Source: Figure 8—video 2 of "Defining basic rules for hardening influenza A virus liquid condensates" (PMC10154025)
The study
The authors study viral inclusions, cytosolic condensates linked to viral ribonucleoproteins (vRNPs, followed through the nucleoprotein NP) and the host protein Rab11a. They change temperature, component concentration or vRNP interactions (with nucleozin, a drug that sticks NP together) and examine the material properties of the inclusions.

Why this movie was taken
It is the vehicle (DMSO) control of a coarsening assay in human A549 lung cells stably expressing dominant-negative Rab11a (GFP-Rab11a-DN). Cells were transfected with mCherry-NP, infected with PR8 virus, and given DMSO for 10 min at 12 h post-infection before imaging. This file is the green channel alone; companion files show mCherry-NP and the merge. The caption calls the green signal paGFP-NP, but the figure legend and a companion caption describe GFP-Rab11a-DN cells with mCherry-NP, so green is probably GFP-Rab11a-DN; this is unsure. The box is not explained. One frame per second; printed clock 00:00:00 to 00:01:59. Scale bar 10 µm.

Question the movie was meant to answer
How is the green signal distributed in these vehicle-treated cells, and do any bright structures meet, merge or change shape over two minutes?

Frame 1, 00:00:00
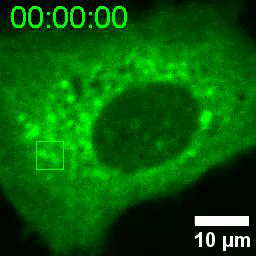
This A549 lung cell is 12 h into influenza infection, when newly made vRNPs have normally left the nucleus to travel toward the plasma membrane for packaging. In other work, active, GTP-bound Rab11a on recycling-endosome membranes captures vRNPs, and the two concentrate near ER exit sites into liquid-like inclusions, where the eight genome segments are thought to meet. Dominant-negative Rab11a cannot take up the active form; in the same kind of cell line it sits mainly on the trans-Golgi network with some diffuse cytosolic protein, infection does not redistribute it, and NP stays diffuse (PMC6456594). DMSO alone gives the baseline against which nucleozin, which glues NP together, can be judged; the test is whether structures meet, fuse or round up.

The reporter occupies much of the cytosol as a diffuse pool and concentrates around the nucleus in irregular patches and puncta, mostly 1–2 µm across, densest on one side and with one larger compact body against the opposite nuclear edge. The companion mCherry-NP channel of this same cell shows NP brighter in the nucleus than in the cytosol, and no richer in these puncta than in the cytosol beside them. The reporter is nuclear-poor, so it is almost certainly GFP-Rab11a-DN and not NP, and its bodies are probably Golgi or endosomal membranes, not viral inclusions. Small gaps among the patches, the elongated one included, are poor in NP too and are probably organelles that exclude both proteins. One still cannot show fluidity.

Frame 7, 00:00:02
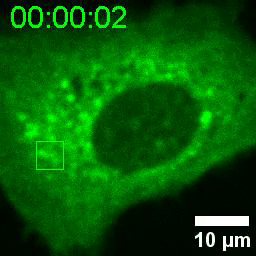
The larger reporter-bearing structures essentially hold their places over these two seconds, and none clearly meets or merges. The two puncta beside the elongated organelle-like gap stay about 3 µm apart, and the compact body against the far nuclear edge keeps its position and outline. Motor-driven endosomes in other cells run at roughly 1 µm/s and would have moved visibly, so these bodies are probably tethered, crowded in among perinuclear membranes, or simply between runs.

Their stillness does not make them solid: a micrometre-sized liquid body would also diffuse very little in this time, and with no contact between bodies, fusion has not been tested. The outermost cluster looks slightly more compact and the fainter mesh between patches shifts in texture, but these changes are too close to noise and compression to count as remodelling. Small vesicles could still be moving unseen within the diffuse cytosolic pool.

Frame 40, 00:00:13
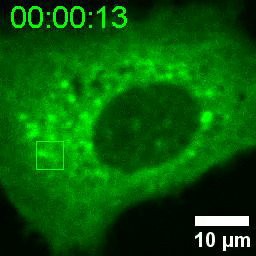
The larger reporter-bearing bodies stay anchored over these eleven seconds, shifting by only a few tenths of a micrometre, and no pair clearly meets or fuses. The two puncta beside the elongated gap remain about 3 µm apart. A pause between motor runs now explains this less well, since all of them would have to be paused together; tethering to perinuclear membranes or slow diffusion in crowded cytosol is more likely.

The compact body at the far nuclear edge looks somewhat rounder, and the outermost cluster now looks more like two lobes. Surface tension could round a liquid body, but membranes tilting or shifting in depth would look similar, and the changes are near the resolution limit. The fine mesh between patches rearranges more, probably as small vesicles and tubules move.

Faint spots within the nucleus persist, so they are probably real. In the companion channel NP is slightly depleted at the clearest of them, which suits cytosol or membrane folded into the nuclear envelope, or lying above or below it, better than NP itself.

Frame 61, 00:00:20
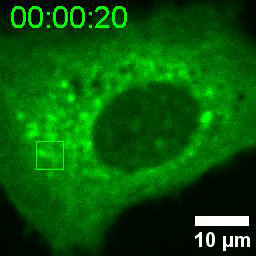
The reporter-bearing bodies still behave as separate, mostly anchored structures, and none meets or fuses. The two puncta beside the elongated gap remain about 3 µm apart, and the outermost cluster keeps its two lobes without merging into one. The small punctum just beyond that cluster is the exception: it holds still at first, then shifts about 0.4 µm toward the cell edge in the last few seconds. That is well short of a sustained motor run, so a brief tug on a tethered vesicle, or confined diffusion, is more likely.

The compact body at the far nuclear edge now looks elongated and tilted, so the rounding I noted earlier did not last and should not count as surface-tension relaxation. Its fluctuating outline could come from a small cluster of membranes turning or shifting in depth, though a soft condensate being pushed by its surroundings remains possible. Fluidity is still untested.

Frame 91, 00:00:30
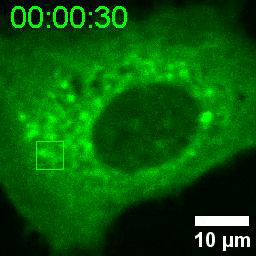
The reporter-bearing structures keep jostling within small confines, still without a clear meeting or fusion. The small punctum beyond the outermost cluster drifts back toward the cell interior by roughly 0.3–0.4 µm, undoing its earlier outward shift. That return favours confined or tethered motion over the start of a motor run toward the cell edge. The pair beside the elongated gap remains almost 3 µm apart.

The compact body at the far nuclear edge shortens from about 1.6 times longer than wide to about 1.3, without becoming round. Since its length has now gone back and forth, its shape is fluctuating rather than relaxing once after a fusion; shifting membranes fit most easily, though a soft non-viral body is possible.

The two lobes of the outermost cluster look less separate, but its irregular outline shows no rounding, so blurred neighbours are as likely as coalescence. In the boxed region a short streak stands out a little more, perhaps a tubule or adjacent vesicles.

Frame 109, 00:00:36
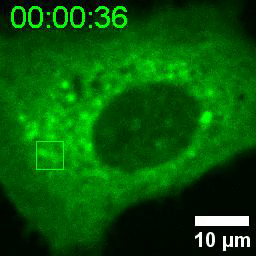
The reporter-bearing bodies remain caged in the perinuclear cytosol, and again none meets or fuses in these six seconds. The pair beside the elongated gap is still a little under 3 µm apart, with each punctum staying compact, so over half a minute they have neither approached nor drifted freely. Attachment to neighbouring membranes or cytoskeleton, or simple crowding, would hold them this way. The outermost cluster keeps its irregular, partly divided outline, which weakens the idea that its lobes were coalescing.

The compact body at the far nuclear edge becomes slightly elongated and tilted again, supporting fluctuation over lasting relaxation. Over the nucleus's upper side, the smaller patches regroup while the larger bodies stay put, probably as vesicles and tubules shift or pass through focus. The streak in the boxed region persists but fades a little, with no sign of fusion there. These bodies' material state remains undecided.

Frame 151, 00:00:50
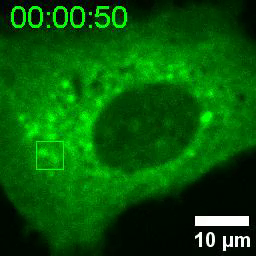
The reporter-bearing structures remain locally confined over these fourteen seconds, while the finer perinuclear network keeps rearranging around them. In the boxed region the middle of the faint streak dims, leaving two spots about 2 µm apart that hold their places. This favours neighbouring vesicles over one continuous tubule, although a tubule that thinned between two swellings could look similar. It is the opposite of coalescence.

The compact body at the far nuclear edge lengthens again, to about 1.6 times longer than wide for several seconds around 00:39–00:45, then shortens in place. The change lasts long enough to be real, and with no partner arriving it looks like membranes extending and drawing back in an anchored compartment.

The pair beside the elongated gap is still a little under 3 µm apart, and the punctum beyond the outermost cluster has gone nowhere, strengthening the case for tethering or crowding. Patches between the outermost cluster and the nucleus become more distinct without visibly joining.

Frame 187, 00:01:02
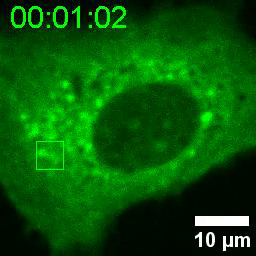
The reporter-bearing bodies stay caged for another twelve seconds, and none clearly meets or fuses. The pair beside the elongated gap is still a little under 3 µm apart. The punctum beyond the outermost cluster shifts about 0.4 µm inward, to the inner limit of its earlier range. A full minute of this favours attachment or crowding over free movement.

In the boxed region the two spots remain, still about 2 µm apart, though the band between them fills in a little. Neighbours of fixed spacing, perhaps joined by a thin tubule, fit this better than a pair approaching to fuse.

Between the outermost cluster and the nucleus, one patch loses definition among finer spots, probably as small membranes rearrange. A punctum against the near nuclear edge looks more compact, but no partner visibly joins it. The compact body at the far edge remains tilted, without lasting rounding.

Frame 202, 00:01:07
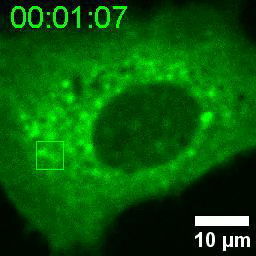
The reporter-bearing bodies remain caged, and no pair meets or fuses in these five seconds. The pair beside the elongated gap is still a little under 3 µm apart, and the outermost cluster keeps its irregular outline. The punctum just beyond that cluster stays in place but becomes dimmer, which suggests a small shift in depth or a spreading of its membrane rather than transport.

Along the upper side of the nucleus, fine patches and the small organelle-like gaps between them regroup slightly, probably because vesicles, tubules and neighbouring organelles jostle one another. The punctum against the near nuclear edge loses a little of the compactness I noted earlier, so that was not lasting condensation. In the boxed region the two spots stay about 2 µm apart with a faint band between them. Confinement is now well supported, but without contacts it says little about whether the bodies are liquid.

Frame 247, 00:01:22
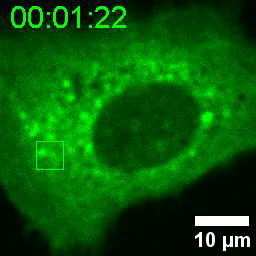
A new compact punctum stands out in the cytosol about 3.5 µm beyond the compact body at the far nuclear edge. A dim, elongated patch of reporter was already there; between about 01:06 and 01:12 it roughly doubles in contrast and rounds up, and it then stays put. Reporter-bearing membrane may have gathered there or risen into the imaged plane. NP is not enriched at this spot in the companion channel, so it is no sign of a viral inclusion forming, and no second body visibly joins it.

The other bodies stay caged and none clearly fuses. The pair beside the elongated gap is still about 2.7 µm apart. A faint curved extension below its lower member becomes clearer around a small reporter-poor gap, probably reporter on membrane bordering another organelle, though the arc is close to the resolution limit.

The punctum beyond the outermost cluster brightens again with almost no net movement, but becomes elongated, pointing toward the cell edge. In the boxed region the inner spot weakens beside a steady outer one. The compact body at the far nuclear edge looks a little rounder, within its earlier fluctuation.

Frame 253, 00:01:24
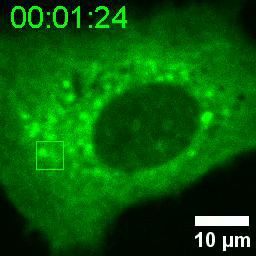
The reporter-bearing bodies remain caged, and none clearly meets or fuses in these two seconds. The pair beside the elongated gap is still about 2.7 µm apart. The punctum beyond the outermost cluster stays elongated and only jitters by one or two tenths of a micrometre, so it again looks tethered or confined.

The arc beside the pair's lower member is still traceable around its small reporter-poor gap, which fits reporter on membrane wrapped against another organelle, though this remains tentative. The puncta against the near nuclear edge stay distinct from their neighbours, and the recently brightened punctum beyond the far nuclear edge holds its place and shape. With nothing gained, lost or joined, this stretch adds persistence but no test of fluidity.

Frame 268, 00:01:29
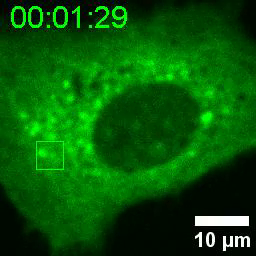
The reporter-bearing bodies remain confined for these five seconds, and none meets or fuses. The punctum beyond the outermost cluster stays elongated, its long axis pointing toward the cell edge, and creeps outward by no more than about 0.2 µm. A vesicle or short tubule held at one end, perhaps lined up along a microtubule, would look like this; free diffusion would not keep one orientation.

The pair beside the elongated gap stays about 2.7 µm apart, and the curved extension by its lower member persists around the small gap. A second reporter-poor gap nearer the nucleus also persists with an irregular outline. It is weakly NP-poor as well in the companion channel, so it is probably a real organelle that excludes both proteins.

In the boxed region the outer spot is clearly the brighter, with a faint inner neighbour 2 µm away, and they do not join. Fluidity remains untested.

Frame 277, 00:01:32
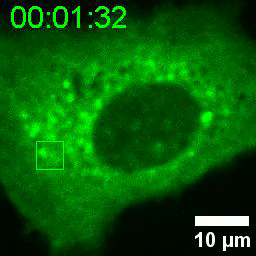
The reporter-bearing bodies stay caged for another three seconds, and none meets or fuses. The pair beside the elongated gap is still about 2.7 µm apart, both members keeping their places and brightness. The second gap nearer the nucleus persists without a resolvable change of outline, as expected of an organelle wedged among the membranes.

In the boxed region the outer spot stays bright beside its faint inner neighbour, with no sign of joining. The punctum beyond the outermost cluster remains stretched toward the cell edge but does not advance, and the compact body at the far nuclear edge barely changes. Confinement holds, but fluidity remains untested.

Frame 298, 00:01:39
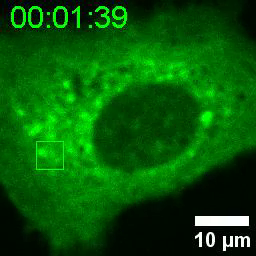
The small punctum beyond the outermost cluster breaks out of its earlier range: already stretched toward the cell edge, it creeps outward and then shifts faster, about 0.7 µm in all and mostly in the last three seconds, drawing into a streak that points outward. A few tenths of a micrometre per second in one direction fits a motor pulling a vesicle or tubule along a microtubule, slower than the 1.45 µm/s mean measured for vRNP carriers in other work (PMC3120830). My reading of this punctum as merely tethered now looks too strong; it may have been paused or only loosely held. A smooth stretch like this suits membrane better than a rounding droplet, although a second small carrier lined up ahead of it could look the same.

The other bodies stay caged and none fuses; the pair beside the elongated gap is a little over 2.5 µm apart. The outermost cluster begins to draw into a more distinct tilted rod, with a faint spot beside it. Patches above the nucleus soften into mesh. Fluidity remains untested.

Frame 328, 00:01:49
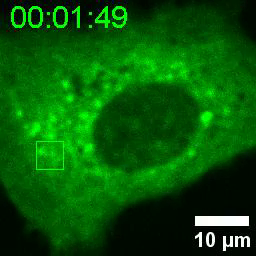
The punctum beyond the outermost cluster keeps going outward for about four more seconds, another 0.4 µm, and then stops and rounds up. By the end of these ten seconds it sits compact about 0.9 µm from where it was at 01:32, and the streak is gone. A short motor step followed by capture at a new site fits this, as does membrane drawn out and then gathered at its outer end; a sustained run toward the plasma membrane does not.

The other reporter-bearing bodies stay caged, and none fuses. The outermost cluster becomes a tilted rod while its faint neighbour remains separate, so membranes are probably lining up or turning there; a droplet after coalescence would shorten and round instead. The pair beside the elongated gap stays 2.6–2.7 µm apart, with the upper member slightly narrower. The compact body at the far edge keeps its shape. In the boxed region the inner spot continues to weaken. Fluidity remains untested.

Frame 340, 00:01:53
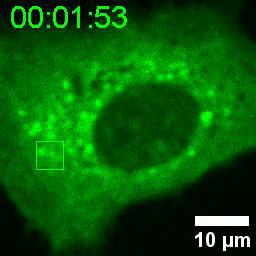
The punctum beyond the outermost cluster swings back toward the cell interior: it holds almost still, then shifts roughly 0.4 µm inward as it dims and flattens. It still lies about 0.6 µm outward of its 01:32 position, so this is only a partial return. Recoil of a loose tether, confined diffusion around a new site or a short inward step would all fit.

The upper member of the pair beside the elongated gap has become oval, about 1.4 times longer than wide, with its long axis running along the gap; at the start of the movie it was round. It is probably membrane settling or being squeezed against the neighbouring organelle, and a droplet relaxing under surface tension would do the opposite. The pair remains 2.6–2.7 µm apart, so this is no approach to fusion.

The other reporter-bearing bodies stay caged, and none fuses. The puncta against the near nuclear edge hold their places. Fluidity remains untested.

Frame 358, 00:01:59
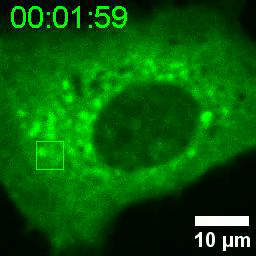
The reporter-bearing bodies finish the two minutes still caged, with no clear fusion. The outermost cluster remains a tilted rod while a faint spot stays separate beside it. It stays elongated, so this looks more like membranes regrouping or turning than a droplet rounding after coalescence. The punctum beyond it swings about 0.3 µm outward and back, ending about 0.6 µm outward of its 01:32 position, which fits loose tethering around a new site.

The pair beside the elongated gap is still about 2.6 µm apart, its upper member still oval, and the boxed region keeps mainly its outer spot.

Across the movie, the reporter, almost certainly Rab11a-DN, divides between a diffuse cytosolic pool and small perinuclear bodies that jostle and change shape. The companion channel shows NP nuclear and diffuse in the cytosol for the whole two minutes, without enrichment in these bodies, so they are probably tethered or crowded Golgi and endosomal membranes and not viral inclusions. In the study's DMSO control without the mutant, NP inclusions do form and two of them meet and merge within about two seconds. The missing coalescence here therefore reflects missing inclusions, not solidity, and is the baseline for nucleozin.

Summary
In influenza-infected cells, other work shows that active Rab11a gathers vRNPs on recycling membranes and helps concentrate them into liquid-like inclusions near ER exit sites. Dominant-negative Rab11a sits mainly on the trans-Golgi network and in the cytosol, and leaves NP diffuse (PMC6456594). Here the reporter fills the cytosol, is largely absent from the nucleus, and concentrates in perinuclear puncta and patches from the first frame to the last. In the companion channel of the same cell, NP is brightest in the nucleus, diffuse in the cytosol and not enriched in these bodies. The reporter is therefore almost certainly GFP-Rab11a-DN, and its bodies are probably Golgi or endosomal membranes. The larger bodies stay caged for two minutes while finer material rearranges around them. Two puncta beside an elongated reporter-poor gap stay 2.5–2.9 µm apart. A punctum beyond the outermost cluster jitters by about 0.4 µm, moves outward by about 1 µm between 01:32 and 01:43, and ends about 0.6 µm from where it began that move. A new punctum brightens beyond the far nuclear edge at 01:06–01:12 and stays. Tethering to membranes or cytoskeleton, or crowding, probably limits movement.

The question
The distribution is clear: a diffuse cytosolic pool plus perinuclear bodies, densest on one side of the nucleus (00:00, 01:59). No two bodies clearly meet and merge. In the boxed region two spots about 2 µm apart keep their spacing while the band between them comes and goes; the inner one weakens toward the end without joining the outer. Shapes do change. The compact body at the far nuclear edge lengthens and shortens (longest at the start, near 00:20 and at 00:39–00:45) without becoming round. The outermost cluster becomes a tilted rod by 01:43, and the upper member of the pair becomes oval by 01:53. None of these changes follows a fusion. Without contacts, the bodies' fluidity is untested; without NP, they are not viral inclusions. In the study's DMSO control without the mutant, two NP inclusions meet and merge within about two seconds, so what is missing here is the inclusions themselves.

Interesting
First, the punctum beyond the outermost cluster elongates toward the cell edge from about 01:15, moves outward at 01:36–01:43, rounds up at its new place and then only partly returns. A motor may be making a short step with a loosely held membrane, but a second carrier could look similar. Confidence is moderate for the move and low for the cause; faster 3D imaging with labelled microtubules, then nocodazole, would test it.

Second, a dim elongated patch about 3.5 µm beyond the compact body turns into a bright, compact punctum within about six seconds and lasts to the end. I am confident of the brightening, but not of whether reporter gathered there or membrane rose into the imaged plane; volume imaging with Golgi and transferrin markers would tell.

Third, reporter-poor gaps persist among the patches, and the elongated one beside the pair is NP-poor too. They are probably organelles that may confine nearby puncta, and the upper member of the pair stretches along the elongated one late in the movie. I am fairly sure they are real, but the confinement is a guess; mitochondrial, lysosomal and lipid-droplet dyes with 3D tracking would test both ideas.

